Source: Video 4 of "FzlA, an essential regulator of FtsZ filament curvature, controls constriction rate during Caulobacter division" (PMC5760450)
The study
FzlA binds FtsZ, the tubulin-like protein that forms a ring at midcell before division. The authors made point mutants of FzlA and compared strains carrying a mutant as the only copy of the gene with wild type, asking what FzlA does in cell division.

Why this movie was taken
It is one of four matching time-lapses (wild type and three fzlA mutants). This one should be the strain fzlA-NH3 (EG1909), in which FzlA carries one amino acid change, R144D; the strain is inferred from the file order and caption number, as no label is visible in the frames supplied. Cells were synchronized, and isolated swarmer cells were placed on a 1% agarose pad made with PYE medium. Single panel, phase contrast, 100x objective; cells are dark on a grey background and there is no fluorescent marker. One image every 5 min, played at 8 frames per second; 55 frames. The methods state 3 h of imaging, which does not match 55 frames at 5 min, so total duration is unsure. No clock or scale bar is visible in the frames supplied.

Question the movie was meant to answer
How do cells of this strain grow, change shape and divide over time?

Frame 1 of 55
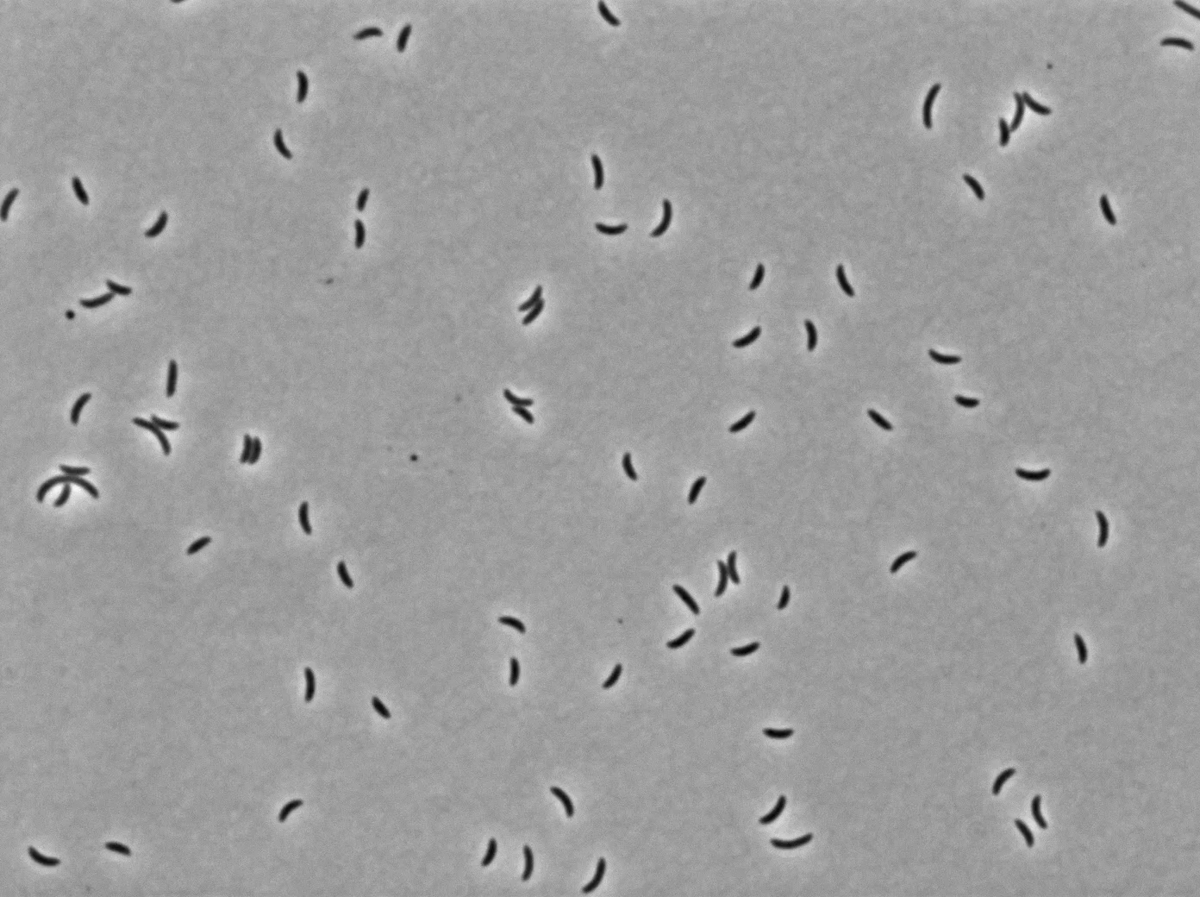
These Caulobacter crescentus cells are mostly at the start of their cycle, before any visible division. The isolated swarmers are short, crescent-shaped rods without a clear waist, their curve presumably set by crescentin along the inner side. Lengths already vary, and a few cells are noticeably longer, so synchrony is probably imperfect or this strain's newborns are unequal in size.

In wild type, a swarmer differentiates into a stalked cell and begins replicating its chromosome. As the chromosome origins separate, the MipZ gradient leaves midcell as the favoured site for FtsZ polymerization. The ring recruits the division machinery, including the FtsW/FtsI cell wall synthases, and the envelope is remodelled inward until a stalked cell and a slightly shorter swarmer separate. FzlA binds FtsZ filaments and is needed for constriction.

Here FzlA is probably the R144D variant and the only copy, so the movie tests whether the altered protein still supports timely constriction. Elongation and division can be uncoupled: if constriction starts late or runs slowly while growth continues, cells should become long before they separate. The mostly short cells suggest that divisions were being completed before synchronization, although selecting swarmers would also favour short cells. Phase contrast reports cell outline only, so FtsZ and FzlA must be inferred from shape.

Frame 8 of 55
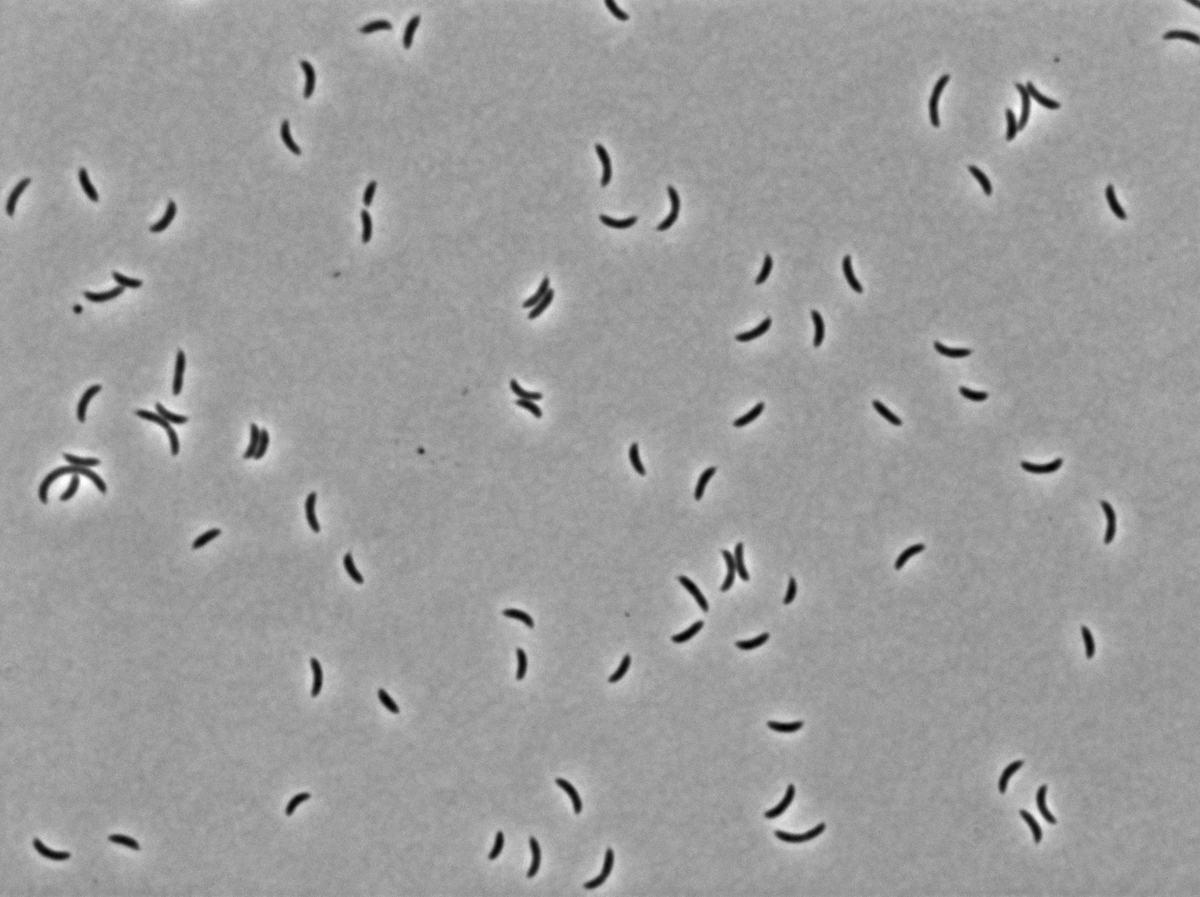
The cells are elongating without dividing: over about 35 min most gain roughly 15–25% in length (median about 20%), gradually, while their width and crescent curve stay much the same. No cell separates and I see no convincing waist, even in the longer cells, which also keep growing.

In other Caulobacter work, young swarmers insert wall along their sides under MreB guidance, and FtsZ then directs a band of elongation at midcell before constriction. Many of these cells are probably passing from swarmer to stalked stage, with MipZ at the pole displacing FtsZ toward midcell, but phase contrast shows neither that switch nor where new wall is added.

Wild-type cells would also be mostly unconstricted at this age, so this lag is no evidence of a defect. It does show that elongation is working in this strain. The test of FzlA is how long cells become before a waist appears, and how quickly it closes.

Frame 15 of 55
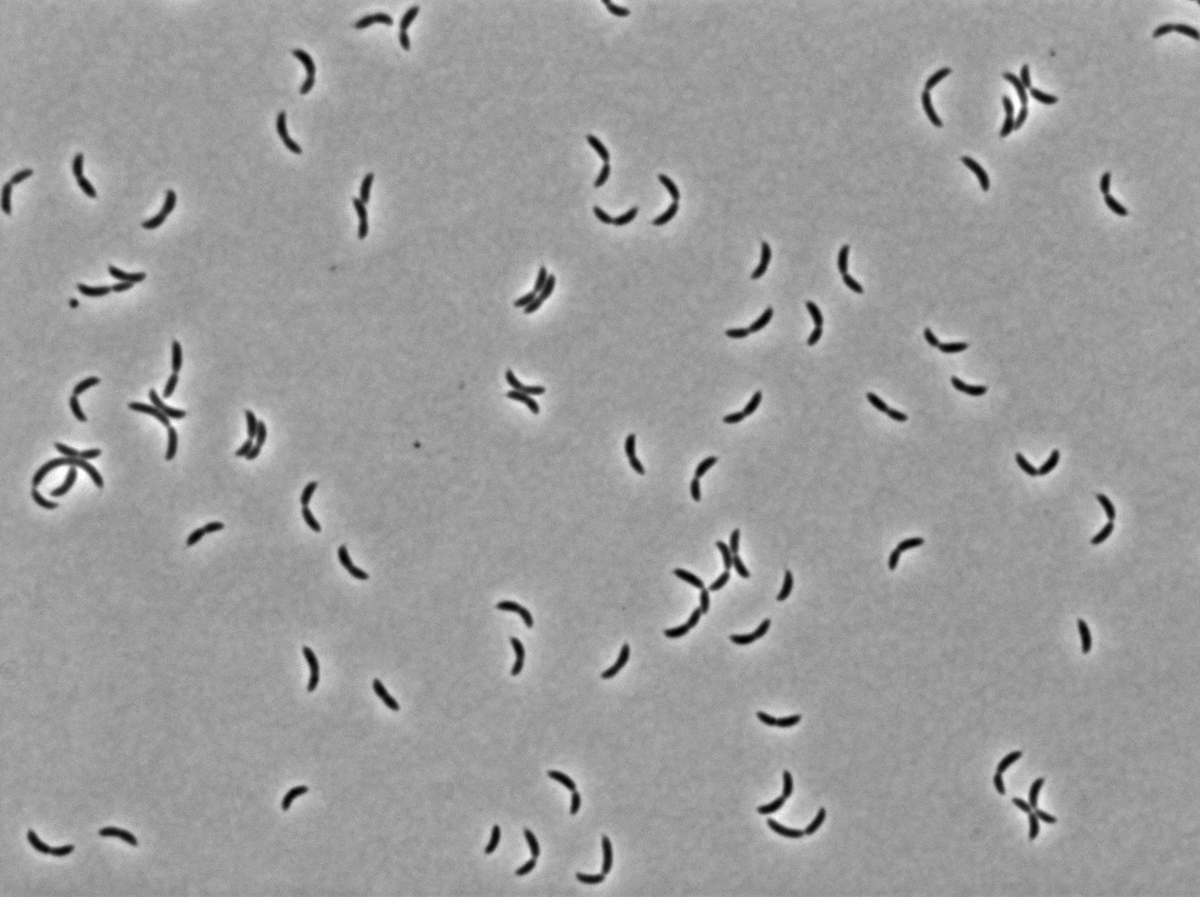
Most cells have now switched from elongating to constricting, so this strain can recruit and activate its division machinery. Faint waists appear in the longer cells at about 50–60 min, then deepen within 10–20 min until many cells are two lobes joined by a narrow neck. Several bend sharply there, probably because the thinned envelope acts as a hinge while both halves keep growing against the agarose. Phase contrast cannot show whether the closest pairs have fully separated.

FtsZ and FzlA are presumably directing FtsW/FtsI to build wall inward. The waist often lies off centre, leaving a longer and a shorter half, as expected if the future stalked cell is the larger one.

Elongation continues through constriction, and the shortest cells still lack a waist, consistent with their being earlier in the cycle. If this is R144D, the variant still permits constriction, but judging whether it is slow needs the matching wild-type movie.

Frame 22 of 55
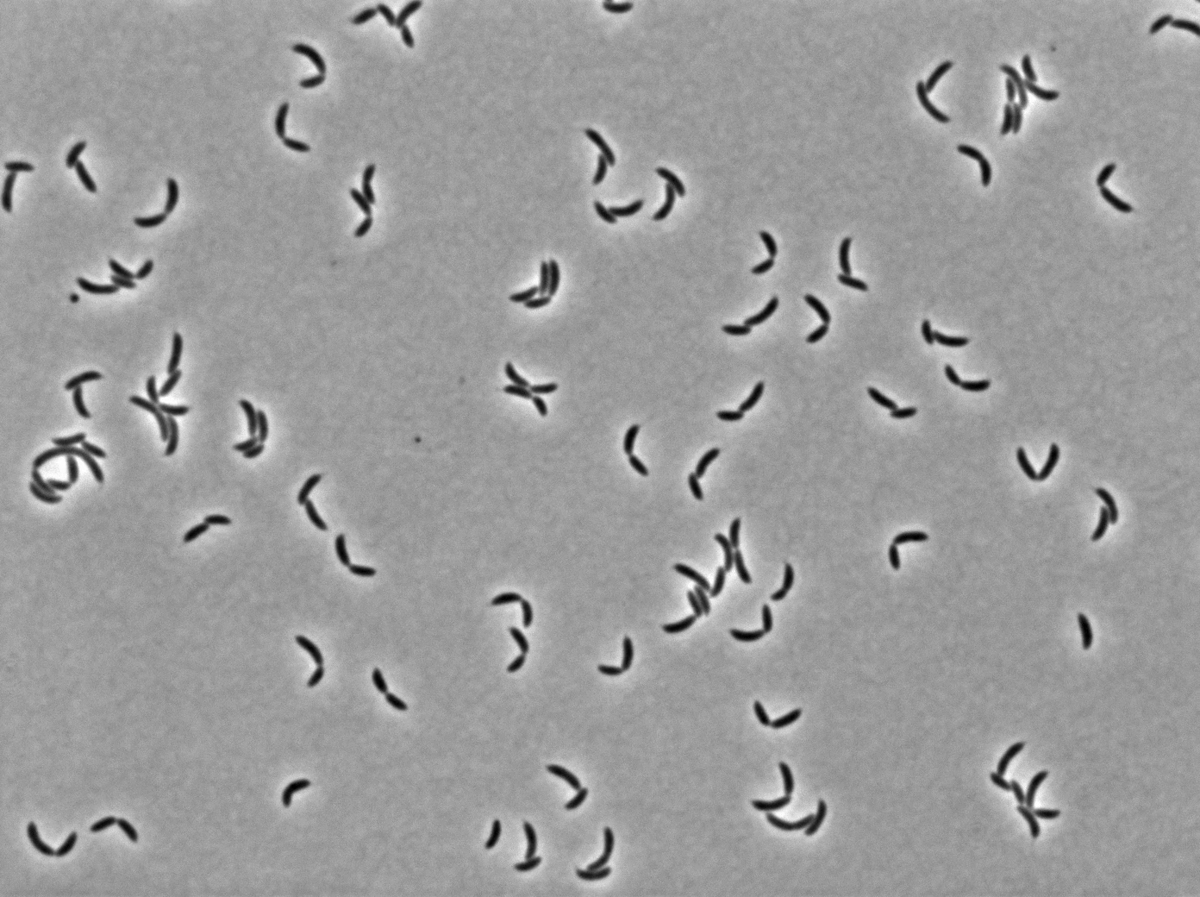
Many cells are now finishing division, so the machinery in this strain can carry constriction through to separation. Daughters that had been joined at a neck pivot, and in several pairs one new pole slips past the other or a daughter swings alongside its sister, which a continuous envelope would hardly allow. These shifts are often abrupt, within one or two frames, after slower bending. Probably the last peptidoglycan and outer-membrane links give way, releasing strain built up by growth on the agarose.

Later cells follow: several that were smooth or barely notched at 70 min are two-lobed by 105 min, without becoming filaments. Constriction therefore closes in tens of minutes, presumably driven by FtsW/FtsI under FtsZ and FzlA control. Many daughter pairs are visibly unequal, and ordinary-length daughters show no convincing second waist yet. The exception is the very long arched founder in the left-hand cluster: it already has a short lobe set off at one end, and the arch now breaks at a second site beside it, as if its extra length held more than one division site.

A few very short cells have barely lengthened, so "earlier in the cycle" may not explain them; they could be slow-growing or arrested.

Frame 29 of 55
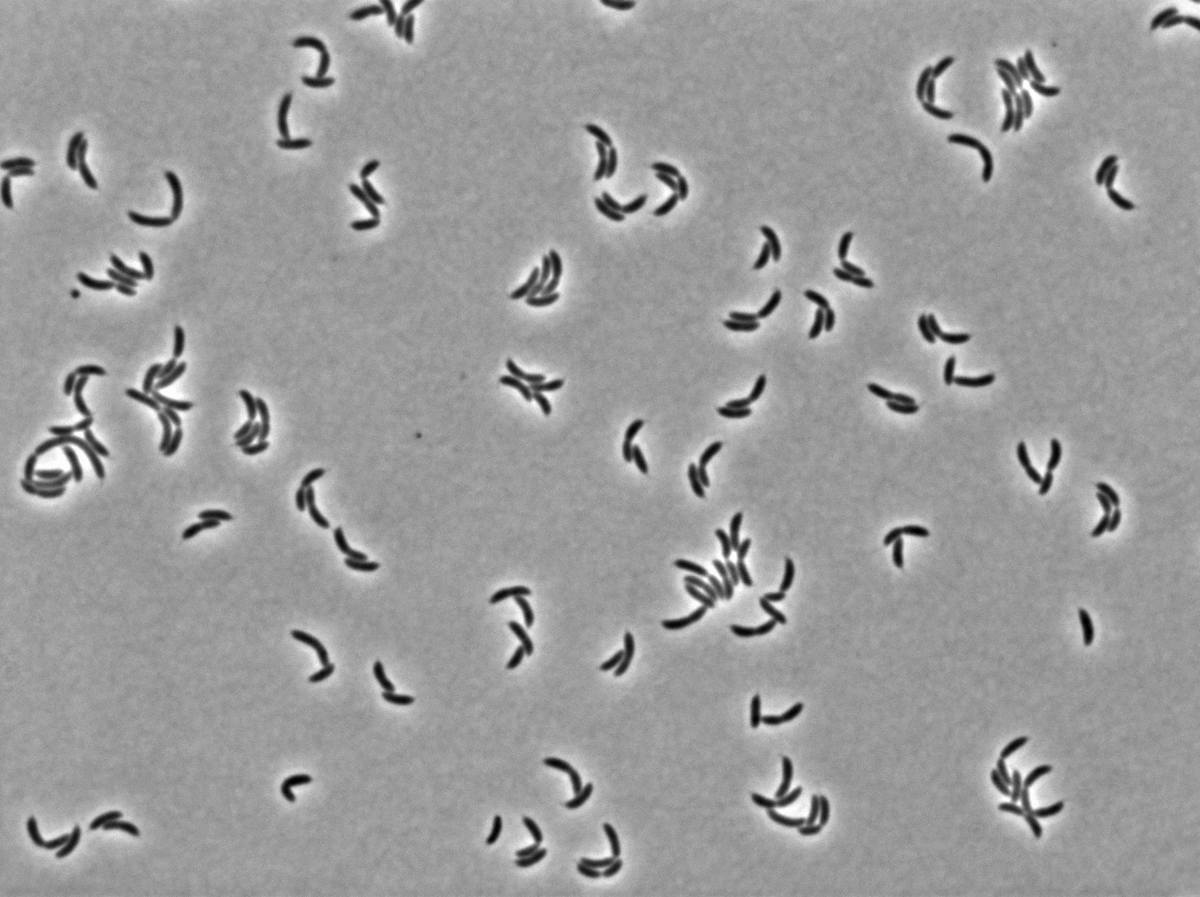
Daughters are completing separation, and some families are already entering a second division round. Many sisters slide past or fold alongside each other, mostly in small steps over 10–20 min, as independent rods growing at a shared, sticky contact would.

Several two-cell families now contain three members, because one daughter has kinked and divided while its sister stays undivided. The one that divides is the longer daughter, and its short inner half often folds flat against the undivided sister. In Caulobacter the stalked daughter is the larger one and restarts replication at once, whereas the smaller swarmer is held in G1 by CtrA [PMC11474046 for size and G1], so the earlier divider is probably the stalked sister; phase contrast does not resolve the stalks. This strain therefore seems to retain asymmetric cycle timing, and FtsZ can presumably reassemble and support constriction again soon after the first division.

Timing still varies: one long cell stays joined with no clear neck. Of the very short cells, one now folds sharply, probably dividing late, which argues against arrest in that cell; two others barely change.

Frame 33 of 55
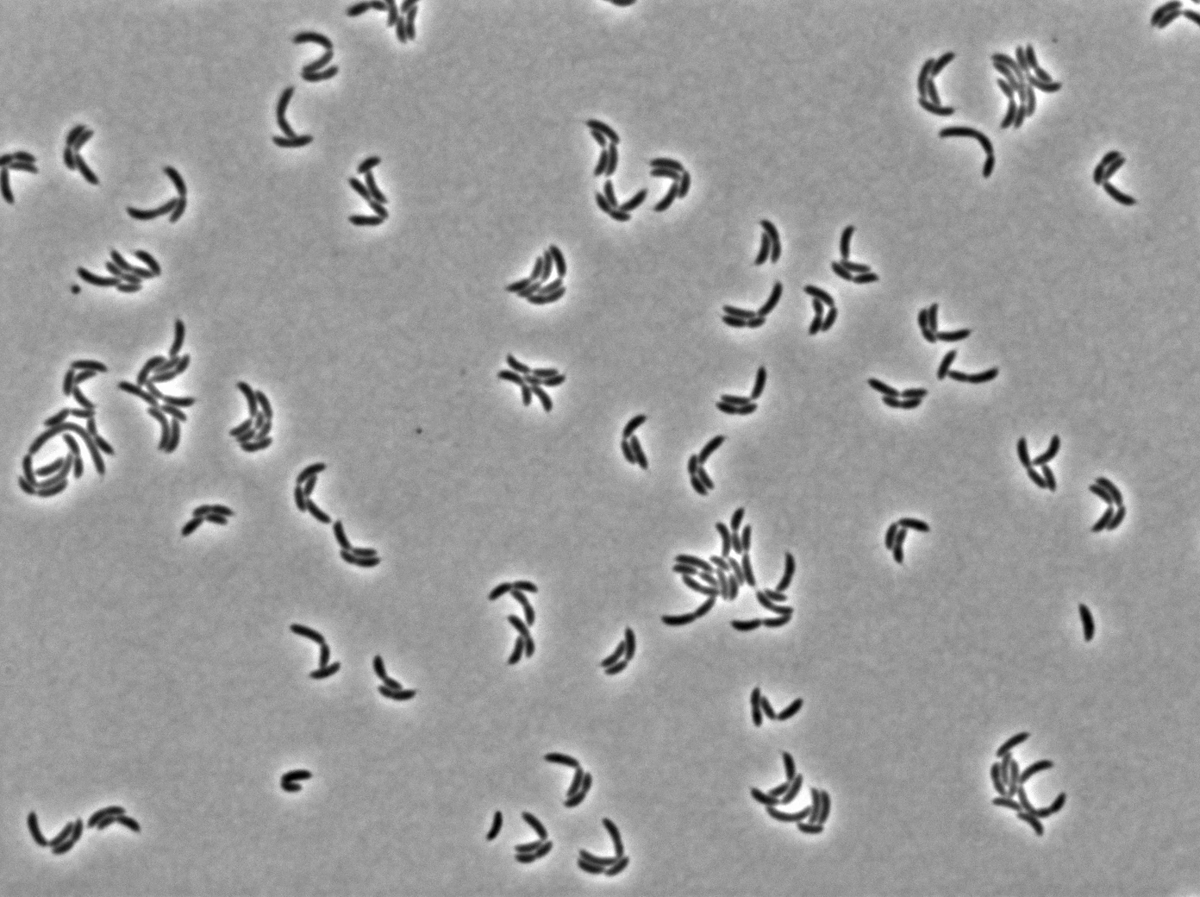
The second round of division is spreading through the field, so this strain can build and close another division site within roughly an hour of the first separation. Many families move from two or three members toward three or four over these 20 min. The longer daughter usually goes first, kinking and releasing a short inner cell beside its sister, as in the U-shaped family, where a side branch appears within 5–10 min and then lengthens slowly. In several families the shorter daughter is now kinking too, which supports asymmetric cycle timing, probably stalked daughter first.

Underneath, FtsZ has presumably left the old division site and reassembled near each daughter's midcell, with the variant FzlA still able to promote FtsW/FtsI activity. Daughters divide while short and keep their curve, so constriction is keeping pace with elongation.

The small late divider has folded into two lobes lying side by side. The long joined cell has now formed a clear neck, well off centre and nearer one end, so its division machinery has started late rather than failed. Two very short cells remain almost unchanged.

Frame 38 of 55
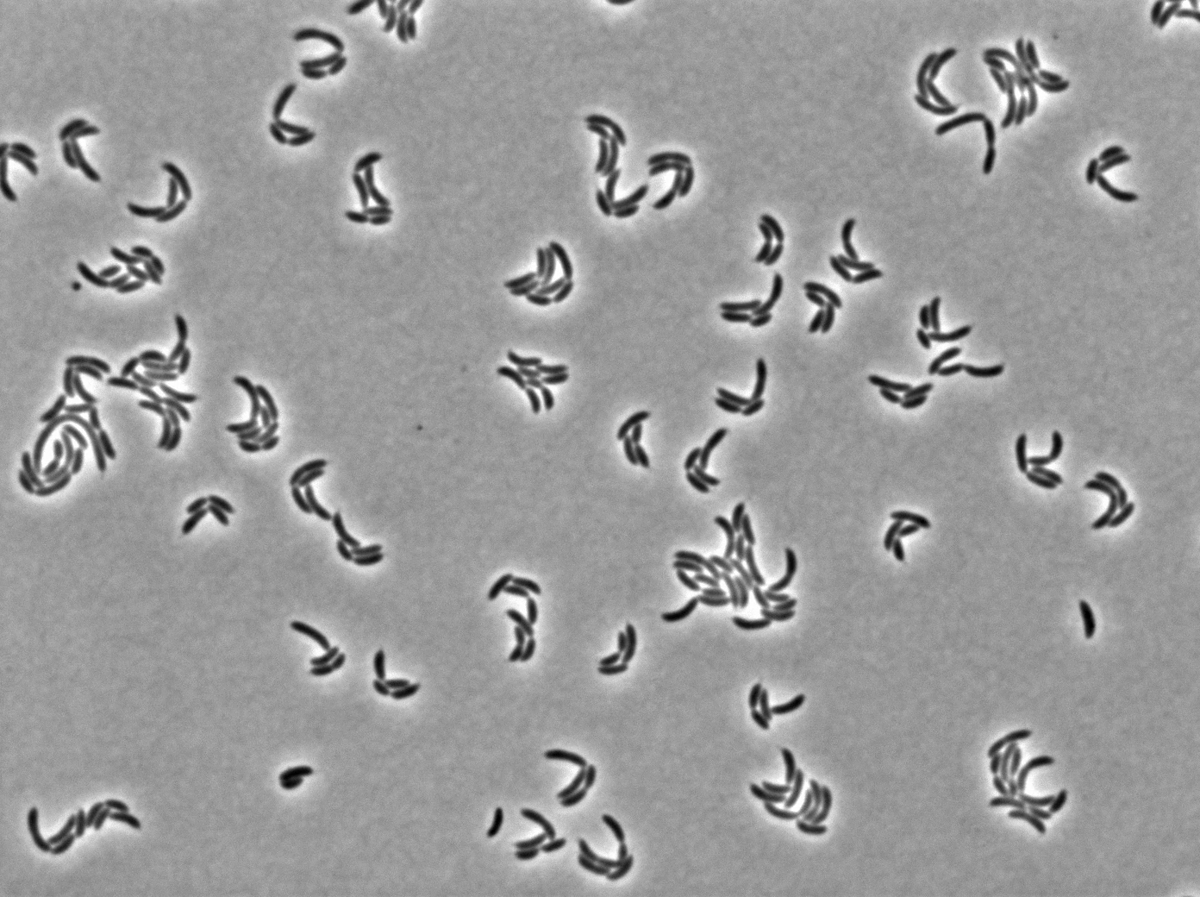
The shorter sisters are now catching up in the second round, so the two daughter lineages in this strain divide out of step but both usually divide. Over about 25 min many three-member families become four, as the previously undivided short daughter kinks and its halves settle side by side. The shorter sister is probably the swarmer-born one, delayed by its G1 phase before FtsZ is positioned and constriction begins. In some families the longer daughter is only now finishing: its inner half swings across to lie flat against the short sister.

Many families keep one curved, undivided cell standing out from a cluster of short ones. That cell is the outer half of the longer daughter, the part that divided first, so it is not a late sister. It carries the founder's outer pole and is probably the stalked cell, already growing toward its next division.

These cells lengthen without becoming filaments, so the variant FzlA, if this is R144D, probably still activates FtsW/FtsI promptly once a ring forms. The long, late cell keeps the neck it already had near one end and now bends into a sharp corner farther along, probably a second division site in a cell long enough for two. The two very short cells still barely grow, pointing to poor growth rather than blocked constriction.

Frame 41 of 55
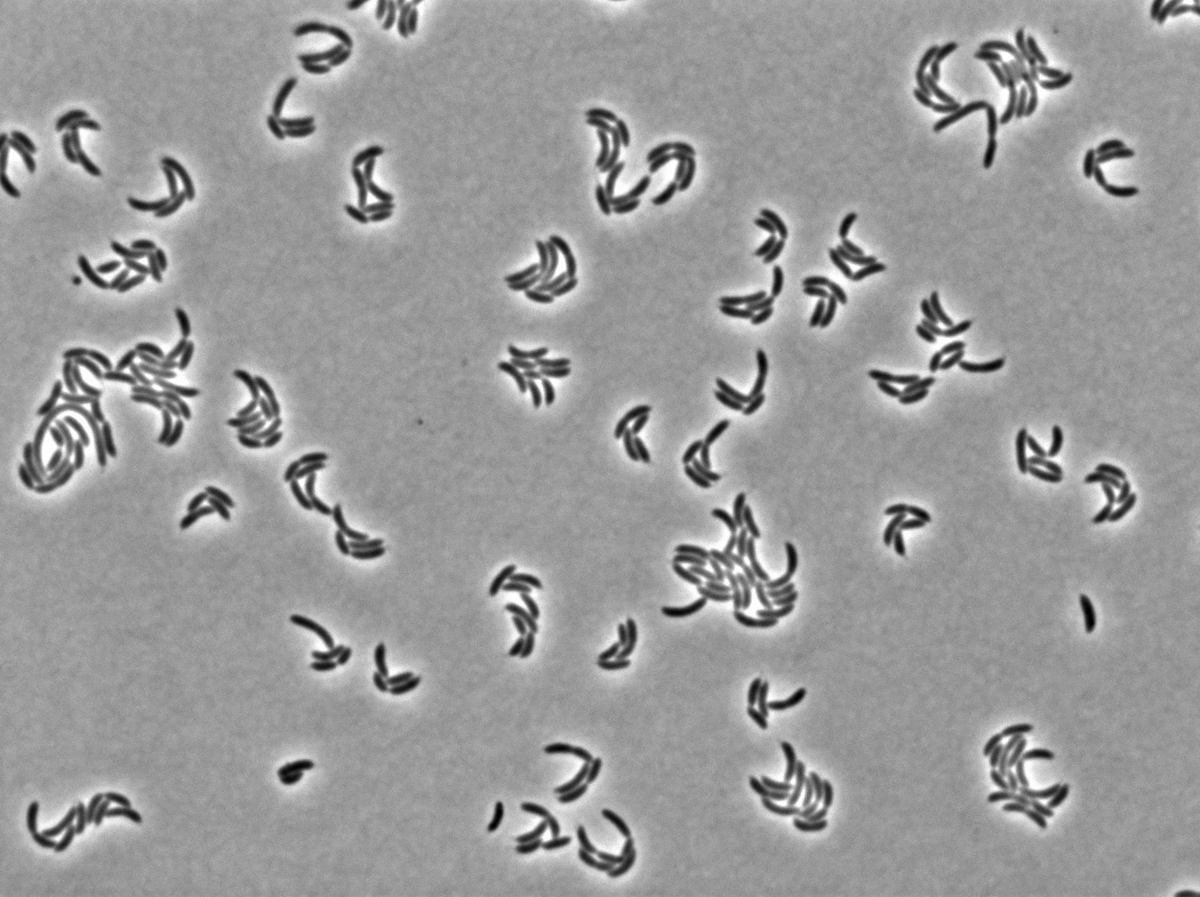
A third round of division is starting in the fastest lineage, the outer half of the longer daughter, and its last step is fast. In the U-shaped family, the J-shaped cell, which already released one daughter when the second round began, stays whole for one frame. By the next its lower half has swung away as a separate short rod, so its final links failed within about 5 min. Nearby families divide their curved outer cell the same way: one arc sharpens to a kink, then reads as two short rods, and another arc folds into a chevron. Growth against the agarose and neighbouring cells probably loads the thinned neck until the remaining envelope gives way.

That these outer cells divide again while some of the small cells from the slower sisters are still whole fits the usual Caulobacter order, with the stalked line re-entering the cycle first; stalks are not resolved, so the identity is inferred. Other outer arcs stay curved and undivided, still lengthening slightly, so timing varies between families but no new filaments appear. The long cell keeps both its end neck and its corner, so it seems to have two division sites, perhaps because its excess length accommodates more than one FtsZ ring. The two isolated short cells barely change.

